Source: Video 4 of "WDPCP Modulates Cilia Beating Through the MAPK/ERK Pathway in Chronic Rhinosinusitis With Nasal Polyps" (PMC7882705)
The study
The authors use nasal tissue from patients and control subjects, and primary human sinonasal epithelial cells (HSECs) from control subjects, to ask whether the planar cell polarity protein WDPCP and the MAPK/ERK pathway have a role in cilia and their beating.

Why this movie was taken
It belongs to a set of three movies of HSECs grown at an air-liquid interface: control, WDPCP-silenced, and treated with the MAPK/ERK inhibitor U0126. This one is the WDPCP-silenced culture (siRNA, Si-WDPCP). The identification rests on the file name and the supplement's list; the frames carry no label. Single greyscale panel, no fluorescent marker described. In the methods, a high-speed camera records at 100 frames per second at 25°C, and beating frequency is measured with SAVA software. Beating was measured on Day-14 of culture, probably the day shown here. The file has 256 frames; whether each is one camera frame is not stated. No clock or scale bar.

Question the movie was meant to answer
How do the cilia of WDPCP-silenced cells beat, compared with control cells?

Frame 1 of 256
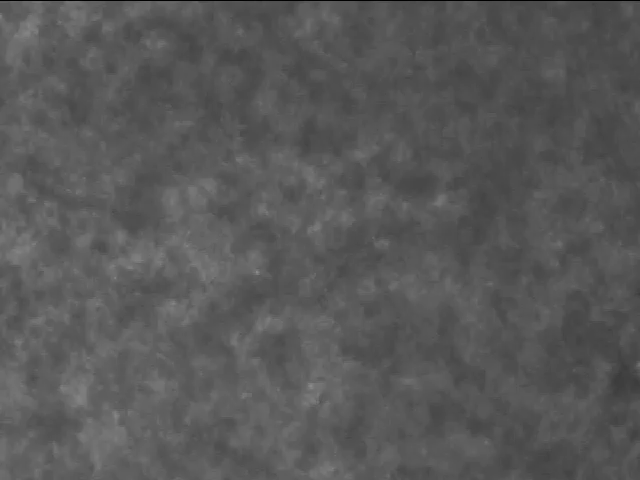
This is a human sinonasal epithelium grown with its apical surface in air, probably seen from above, where ciliated cells differentiate among secretory and basal cells. In airway epithelia generally, each mature ciliated cell carries a couple of hundred motile cilia, each anchored by a basal body. Dynein arms burn ATP to slide the microtubule doublets of the 9+2 axoneme, and the cilium bends in a fast power stroke and slower recovery stroke. Mucus moves only when neighbouring cilia beat in a shared direction and in coordinated waves.

WDPCP is a planar polarity effector. In other systems it works with Inturned and Fuzzy at the ciliary base, helping to load intraflagellar transport proteins and organise actin and septins. Silencing it could therefore leave fewer or shorter cilia, poorly docked or misoriented basal bodies, or weaker beating; the movie tests the beating.

Here the culture presents a continuous, mottled surface without an obvious gap. The unlabelled contrast comes from how cells, cilia and mucus bend or scatter light, so the small bright patches could be ciliary tufts, apical cell surfaces or mucus. Neither single cilia nor cell borders are resolved, and one still frame cannot show whether anything beats. Local brightness flicker in later frames would be the evidence for beating.

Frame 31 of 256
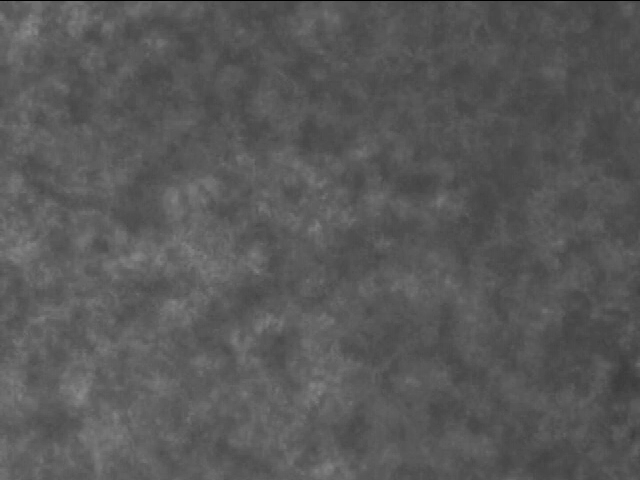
The first sign that cilia are moving in the silenced epithelium is a patch on the far side of the central hollow from the crescent: it brightens, dims and brightens again, with peaks about 22 frames apart. If each frame is one camera frame, that is about 0.22 s, or a few beats per second. Probably a tuft of cilia bends there and changes how much light it scatters, although no single cilium is resolved. Little more than one cycle fits in this interval and the video's compression is still settling, so this is only suggestive.

The large bright patches and hollows hold their coarse layout, as a confluent cell sheet should. The smallest bright specks I considered as possible tufts may not be cell structures, since several fade. In nasal cultures at room temperature, cilia have been reported to beat at 2 to 5 Hz (cited in PMC12193728), so a pace of this order would be ordinary. WDPCP loss need not have stopped every cilium.

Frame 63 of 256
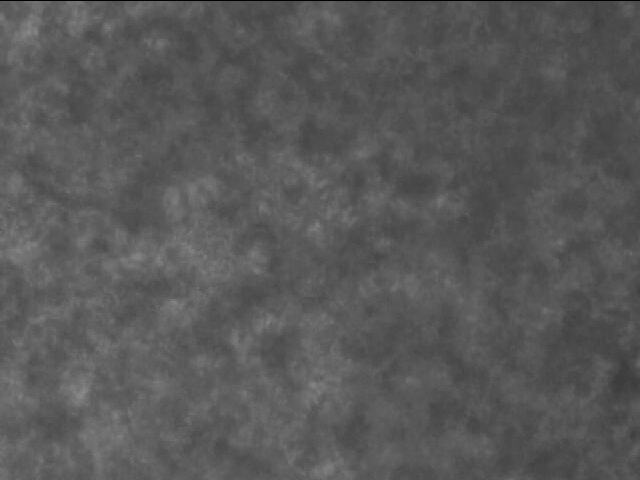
Cilia in part of the WDPCP-silenced epithelium are beating. The patch across the central hollow from the crescent peaks again, about 21 frames after its last maximum, and a second patch further along the same tract peaks twice, 22 frames apart. At one camera frame per video frame this is between 4.5 and 5 beats per second. The two patches do not peak together: the second follows the first by about a quarter of a cycle. A shaking stage would have moved them in step, so independent ciliary tufts explain this better.

These cells must therefore have docked basal bodies, built axonemes and working dynein. Silencing by siRNA is usually partial, so they could be cells that kept enough WDPCP, or WDPCP may be less needed here: in mouse mutants, tracheal cilia still beat normally, whereas zebrafish knockdown makes renal cilia beat weakly and out of order (PMC3841097). The crescent and the rest of the coarse pattern keep their outlines, so the cell sheet itself is steady.

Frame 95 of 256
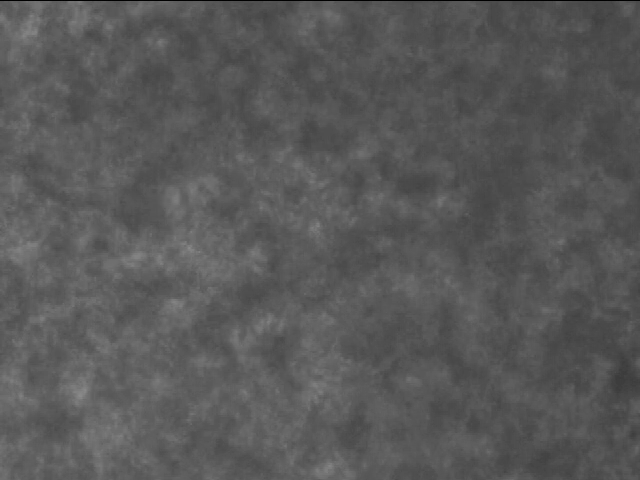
The cilia keep their rhythm. The patch across the hollow from the crescent peaks twice, 21 frames apart, and the second patch along the tract peaks between them, so the two now work almost half a cycle apart. Each swings by roughly 7 to 8% of its mean brightness, which is why the movement is easy to miss by eye. Neighbouring tufts in a mature airway are expected to follow one another in an ordered wave; here patches of the same tract hold a similar pace but little common phase. Weak coupling of this kind could come from misaligned basal bodies after WDPCP loss, but also from gaps between ciliated cells or a young culture.

The crescent beside the hollow takes part only weakly, its short streaks varying with a small swing. Over the same time the surface texture creeps by a tiny distance toward one side, which could be mucus or fluid moving over the cells or a slow drift of the culture.

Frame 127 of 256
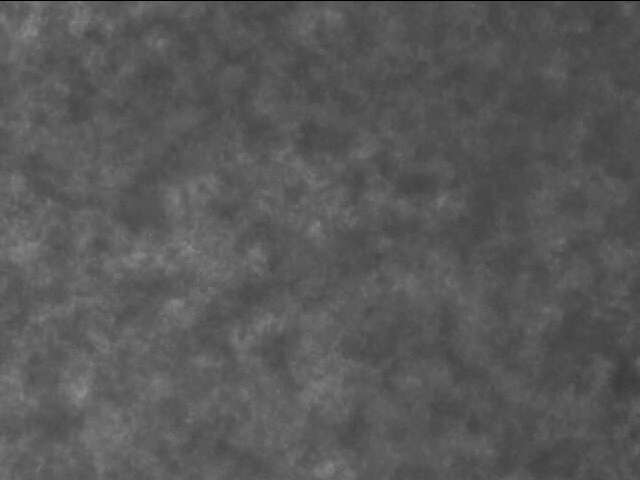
The beating patch across the central hollow from the crescent is at its strongest so far, swinging by about a tenth of its brightness with a peak about 21 frames after the last. The second patch along the tract also keeps time, with peaks 21 frames apart that fall about half a cycle from the first. Such regular repeats at different phases show that the dynein motors of at least some silenced cells can drive sustained bending at close to 5 Hz, if each frame is one camera frame.

Toward the far edge of the epithelium, beyond the dark area, there is no such rhythm. Those cells may lack cilia, carry immotile ones or lie out of focus. A patchy surface of this kind fits uneven knockdown, but ciliated cells are scattered in ordinary cultures too. The crescent's short streaks still vary only faintly and its two limbs begin to look joined, a slow change unlike a stroke.

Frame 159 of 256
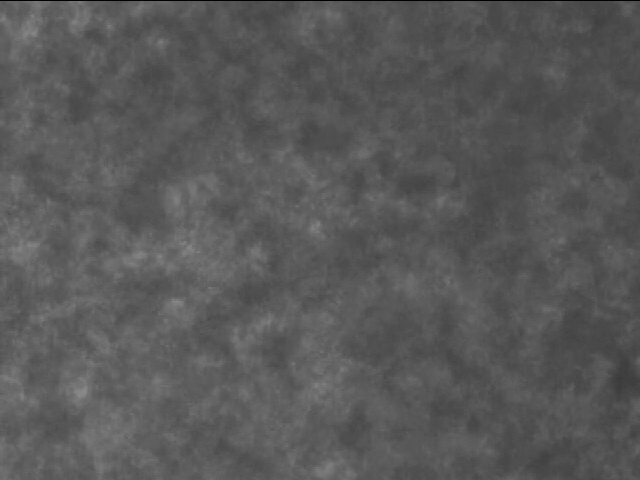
The active tufts go on beating at the same pace: the patch across the hollow from the crescent peaks twice, 23 frames apart, and the second patch once, again out of step with it. The second patch has weakened to about half its earlier swing while the first stays strong, so the tufts vary independently in how far they bend, or in how well they stay in focus. At one camera frame per video frame the record now spans about 1.6 s, or more than seven beats, so this is sustained motility.

A steady frequency with a varying swing is what small groups of cilia would give if ATP supply and dynein cycling were intact while the load on them or their alignment changed. Overlying mucus could add such a load, but none is recognisable here. The crescent's limbs continue to merge into one diagonal band and do not return to their first arrangement, so this part of the surface is slowly changing.

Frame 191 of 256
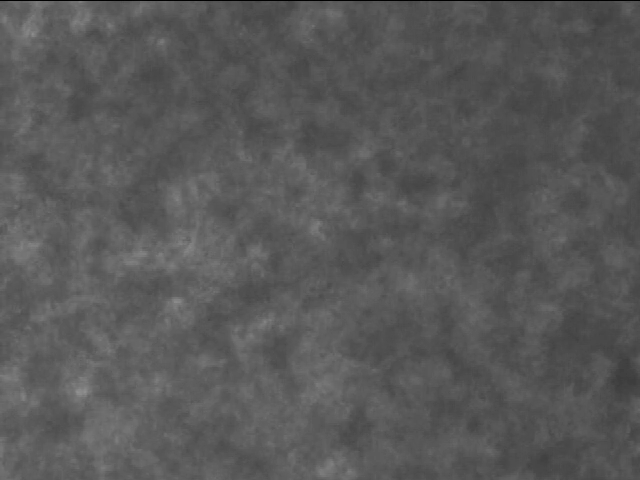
The patch across the hollow from the crescent still keeps its beat but its swing falls to less than half, while the second patch along the tract holds its pace with peaks 19 frames apart. Frequency is preserved while amplitude drops in one place. That suggests the dynein cycle runs on and that either fewer cilia bend together there or the tuft is leaving focus.

The second reading has support, because the surface is slowly changing at the same time. Most of its texture creeps toward one side, some features further than others, and fine detail softens across the field. A uniform shift of the culture would move everything equally, so an overlying film of mucus or fluid sliding over the cells is a plausible explanation, with a slight tilt or focus drift as the alternative. By now the crescent is a continuous diagonal band where it began as two limbs. Culture age also matters: if this is day 14, many airway cultures are still adding cilia, so quiet cells may simply be immature.

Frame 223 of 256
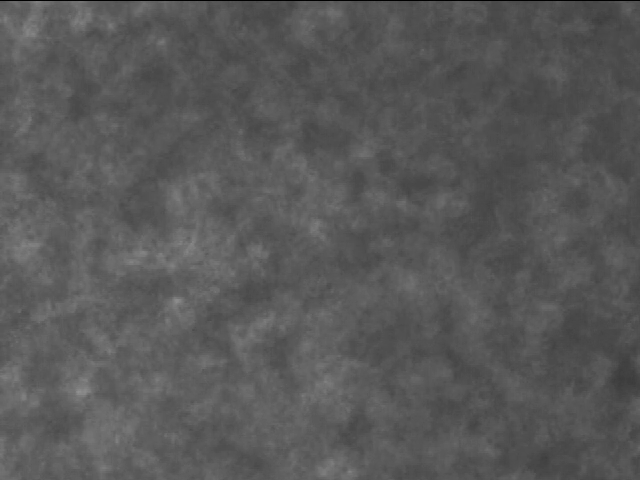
The tufts continue to beat at close to 5 Hz, if each frame is one camera frame. The patch across the hollow from the crescent remains weaker than at its best, with peaks 21 frames apart, while the second patch regains most of its swing. One tuft recovering while the other stays weak argues against a simple field-wide loss of focus as the only cause, and suggests that local bending or local load varies.

This says something about the defect. Active cells neither stop nor slow during the record, so any effect of WDPCP silencing must lie in how many cells beat, how far their cilia bend or how well they are aligned, rather than in failure to sustain a rhythm. None of these can be measured without resolved cilia. The surface texture keeps creeping in the same direction, and the paired bright patches on the near side of the hollow lose contrast as they shift, as if the material above the cells were moving or leaving focus.

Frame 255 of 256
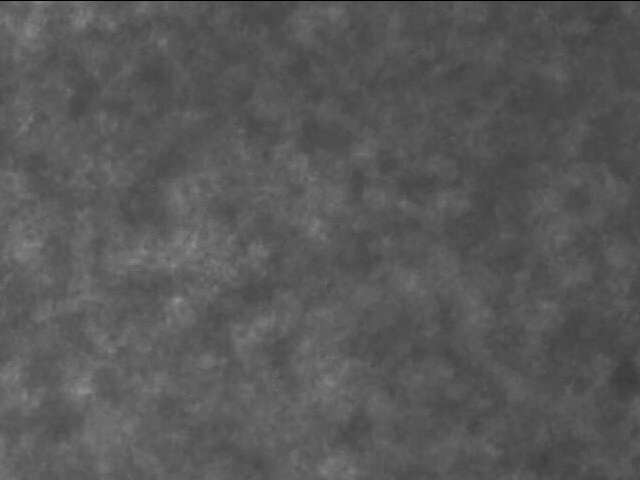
The silenced epithelium ends the recording with its cilia still beating in places. The patch across the hollow from the crescent peaks 19 frames after its last maximum with a partly recovered swing, and the second patch 22 frames after its own, so both have kept close to one beat every 21 frames for the whole record. At one camera frame per video frame that is about 12 beats in 2.5 s. Counting all places with a clear rhythm between 3.3 and 6.3 Hz, about a fifth of the field is active, mostly in the tract beyond the hollow; the far edge stays quiet.

Basal body docking and axoneme assembly have thus succeeded in at least some cells, whatever the knockdown did elsewhere. The texture has meanwhile crept about half a percent of the field's width in one direction, with some features moving about twice as far, while the coarse patches persist. Mucus carried very slowly by poorly aligned cilia could do this, but drift of the culture or of focus could too.

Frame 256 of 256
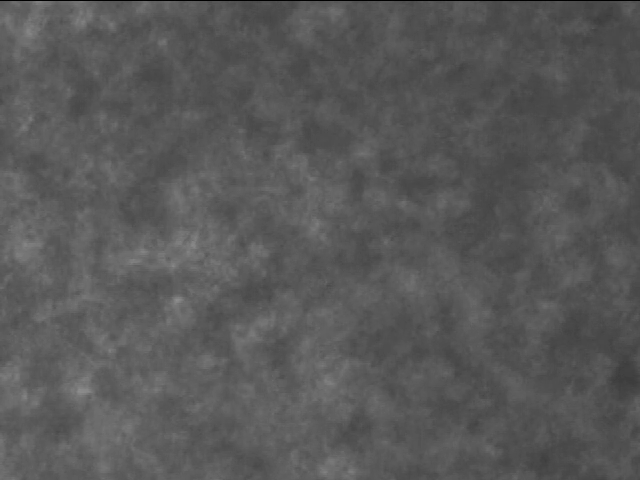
The WDPCP-silenced epithelium did not visibly change in this last step: its patches and hollows keep their places and only the finest grain softens slightly. If this is one camera frame, just 10 ms has passed. A cilium beating near 5 Hz, the pace of the active tufts in this culture, would complete only about a twentieth of its cycle in that time, so a pair of frames so close together cannot show a stroke at this contrast.

The recording as a whole shows cilia that beat regularly but in patches, with a small swing and little shared phase. This fits partial knockdown, sparse or short cilia, or poorly aligned basal bodies after WDPCP loss, and equally a culture that is unevenly ciliated or partly out of focus. Staining for WDPCP, axonemes and basal bodies in the same field would separate these.

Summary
In airway epithelium generally, ciliated cells use dynein-driven sliding of axonemal doublets to beat hundreds of cilia, and aligned basal bodies let those beats carry mucus. WDPCP works at the ciliary base, where its complex helps recruit intraflagellar transport proteins (PMC9221175), so silencing could reduce ciliary number, length, orientation or motion.

The WDPCP-silenced culture beats in patches. In a tract beyond the central hollow, bright areas rise and fall once every 21 frames from beginning to end, about 4.5 to 5 Hz if each frame is one camera frame at 100 per second. The swing is at most about a tenth of the brightness, so the eye misses it. About a fifth of the field carries a clear rhythm in this range, and the far edge carries none. Patches beat out of phase and agreement in phase fades within about a thirtieth of the field's width, so stage vibration is unlikely; nor does the period match the video's compression cycle. More slowly, the surface texture creeps in one direction and softens, while the coarse pattern persists.

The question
This movie answers the question partly. The silenced cells do beat, regularly and near 5 Hz, but with a small visible swing and in only part of the field. Compared in the same way, the control movie of the set shows a clear rhythm in a smaller part of its field, about 5%, mostly at 2 to 3.5 Hz. The U0126-treated movie shows one in about 13%, mostly around 4 to 5.5 Hz. These three recordings therefore do not show slower or rarer beating after WDPCP silencing. They do not disprove it either: each is one field, focus and contrast differ, cilia are unresolved, and compression hides weak strokes, perhaps most in the control. The frequencies assume the same frame rate in all three. Several fields per culture, in the original recordings, are needed to judge the effect of WDPCP loss.

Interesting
First, active patches keep nearly the same frequency but not a shared phase, and the lag between two of them wanders from about a quarter to just over half a cycle. Cilia may be intact as motors yet poorly coupled, as expected if WDPCP helps align them; sparse ciliated cells would do the same. I am fairly sure of the rhythm but unsure of its cause. Basal-foot orientation in the same field, against control, would test it.

Second, the surface texture moves about half a percent of the field's width over the record, mostly in one direction and unevenly, while the control barely moves. Along with this the paired patches lose contrast and the crescent's two limbs become one diagonal band. A mucus film sliding slowly over the cells could explain this. Confidence is low, because tilt or focus drift could contribute. Beads on the surface, filmed with focus held, would test it.

Third, beating is confined to part of an epithelium that is continuous across the field. Uneven knockdown is a plausible cause, uneven differentiation another. WDPCP and acetylated tubulin staining of the same field would show whether beating cells are those that kept WDPCP.

